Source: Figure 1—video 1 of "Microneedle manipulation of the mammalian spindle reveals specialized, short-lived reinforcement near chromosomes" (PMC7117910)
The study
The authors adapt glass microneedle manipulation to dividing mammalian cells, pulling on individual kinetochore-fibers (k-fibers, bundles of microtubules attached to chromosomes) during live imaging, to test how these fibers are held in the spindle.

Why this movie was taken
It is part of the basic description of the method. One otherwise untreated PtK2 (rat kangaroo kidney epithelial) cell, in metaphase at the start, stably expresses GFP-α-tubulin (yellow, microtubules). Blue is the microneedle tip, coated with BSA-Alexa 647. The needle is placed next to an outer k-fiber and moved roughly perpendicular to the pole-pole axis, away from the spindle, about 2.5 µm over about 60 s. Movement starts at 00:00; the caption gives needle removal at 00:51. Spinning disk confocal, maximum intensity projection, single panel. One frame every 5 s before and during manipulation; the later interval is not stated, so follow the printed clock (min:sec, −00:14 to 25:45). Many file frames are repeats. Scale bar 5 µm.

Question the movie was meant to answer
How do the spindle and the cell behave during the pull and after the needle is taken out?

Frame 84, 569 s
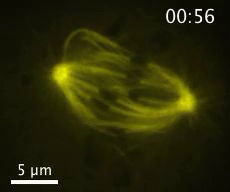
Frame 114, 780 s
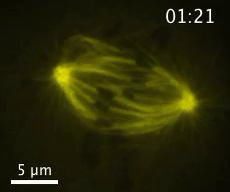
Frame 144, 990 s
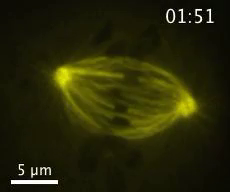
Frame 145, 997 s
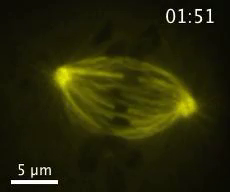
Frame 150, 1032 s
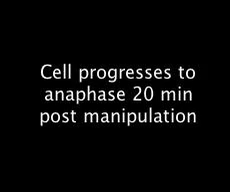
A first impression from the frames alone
The k-fiber stays arched for over 30 s with no load, as if it were too long for its pinned ends. Frames: at 00:56 the needle is gone but the fiber remains a tall smooth arch. The crest sinks only about 0.7 µm by 01:21, and a fading arch is still present at 01:31. Meanwhile both poles are nearly still and the chromosome end does not swing free. Knowledge: an elastic bundle released from a side load would be expected to straighten faster than this unless something holds it. Inference: if contour was gained during the pull (about 7.5 to over 9 µm, low confidence) and both ends are held, the fiber is a buckled strut. It could then flatten only by losing length, through depolymerization, flux at the pole or sliding. Recovery would be limited by tubulin turnover or flux, not by bending elasticity. Slow crosslinker rearrangement is the main alternative.

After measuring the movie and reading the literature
Released spindle fiber arch sinks, dims and vanishes
In the one cell filmed, a bent spindle fiber stayed arched for about 35 seconds after the needle disappeared from view while it sank a little, dimmed and split, and then it was gone within one 5-second interval; the movie cannot tell why.

What cannot be tested comes first. This is one release event in one cell, seen as a projection with no depth information. The four other movies opened stop with the needle in place. The cause of the slow recovery is therefore untested.

What is seen: after needle signal disappears between 00:51 and 00:56, the arch is present in 8 of 8 independent images up to 01:31. Its crest sinks 0.96 µm by 01:21 and 1.3 µm by 01:31, while its height over the chord is still 2.8 µm against 1.0 µm before the pull. The poles hardly move. So persistence is confirmed.

The picture of one smooth rod is not. The chromosome-side part dims from 42.5 to 25.4, and ridge signal in the arch region falls from 4.9 to 2.7 while the lower spindle goes from 4.2 to 3.9. Strands separate. Intensity of the thin pole-side limb, however, shows no steady fall. The arch is then absent at 01:36, in a step where the whole spindle image changes. Which bundle bears the chromosome is unclear.

The turnover explanation is not supported, though not excluded. The 2D length goes from 8.0 to 10.2 to 9.0 µm, but 1.25 µm appears in one 5 to 6 s step, and the first 20 s of recovery run at about 3 µm/min, against a PtK2 flux of 0.55 µm/min. In its favour, the last 20 s before the arch vanishes run at about 0.45 µm/min. Hand-guided 2D traces cannot decide this.

My preferred account is inference: a splaying bundle in a region that stays displaced, ended by full withdrawal, refocus or collapse. The slow manual withdrawal and thin imaging slab allow it, and the pole is still displaced at 01:51. Against it, sinking starts as soon as the needle signal is lost, and the nearby cytoplasm moves back much less than the crest. I give it about 40%.

The source paper reports the return to original structure, and Figure 1G skips from 00:51 to 01:51. The closest opened literature knows k-fiber elongation under a pull. Long et al. 2020 could not be opened, so I claim no novelty beyond one intermediate shape in one cell. I withdraw an earlier claim that a neighbouring bundle settled quickly, because its slope varied as much before release.

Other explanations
1. Pinned over-long strut, recovery limited by turnover or flux (first reader), about 12%. For: contour minus chord 0.5 µm at rest, 3.8 (00:51), 2.7 (01:21), 2.5 (01:31); and from 01:11 to 01:31 the traced length falls only 9.17 to 9.02 µm, about 0.45 µm/min, which is in the range of PtK2 flux (0.55 µm/min, PMC10348741). Against: 1.25 µm of the gain comes in one step (00:05 to 00:11, about 13 µm/min), a step with a picture-wide change (correlation 0.90); the first 20 s after 00:51 shorten at about 3 µm/min (10.21 to 9.17 µm); the end is abrupt. All lengths are 2D and hand-guided, so neither the agreement nor the disagreement is decisive. The decisive test (tubulin marks, 3D, flux blocked) cannot be run.
2. Slow crosslink rearrangement or bridging microtubules holding the arch, about 25%. For: exposed non-kinetochore microtubules and a 20 s reinforcement lifetime in the source paper. Against: that lifetime is for curvature near chromosomes with the needle held. Not tested here.
3. Needle or membrane dimple alone still holding an otherwise intact bundle, about 15%. For: slow manual withdrawal and thin slab. Against: no signal, immediate start of sinking.
4. Free recoil slowed only by drag, about 5%.
5. Display, compression or repeated-frame artefact, under 3%: 8 independent images.

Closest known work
Nearest opened paper: PMC7117910 (source). Same event, recovery given as an endpoint. Left as new: only the intermediate shape in one cell.
PMC10348741 (opened by passages): cites Long et al. 2020 for a pulled k-fiber that stops depolymerizing at its pole and elongates; gives flux and regrowth rates. Differs: ablation and unfocused spindles, no needle release.
PMC9642996 (opened by passages): elastic k-fiber model; leaves network relaxation time as future work.
PMC13081819 (opened by passages): anaphase bundles; reports elongation after needle removal; no arch kinetics in the passages read.
Long et al. 2020 itself: not found by search and not in the open collection under the id tried from memory; whether it follows fibers after release is unchecked, so novelty cannot be claimed.

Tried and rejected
Withdrawn from my first version: that a lower bundle settles within 10 s of release. Its ridge slope (x=105 to 125) was 5 px at 00:36, 4 at 00:41, 1 at 00:46 and 5 at 00:51, all with the needle in, then 4, 2, 1, 2 px; the change after release is within the earlier variation.
Unconstrained tracing jumped to lower bundles and was replaced by way-point tracing, with no trace at 21, 31 and 46 s. Bleaching alone does not explain the dimming, but leaving the focal slab could. Cytoplasmic recoil as sole driver: not supported. Focus change versus true collapse at 01:36: cannot be separated without z.

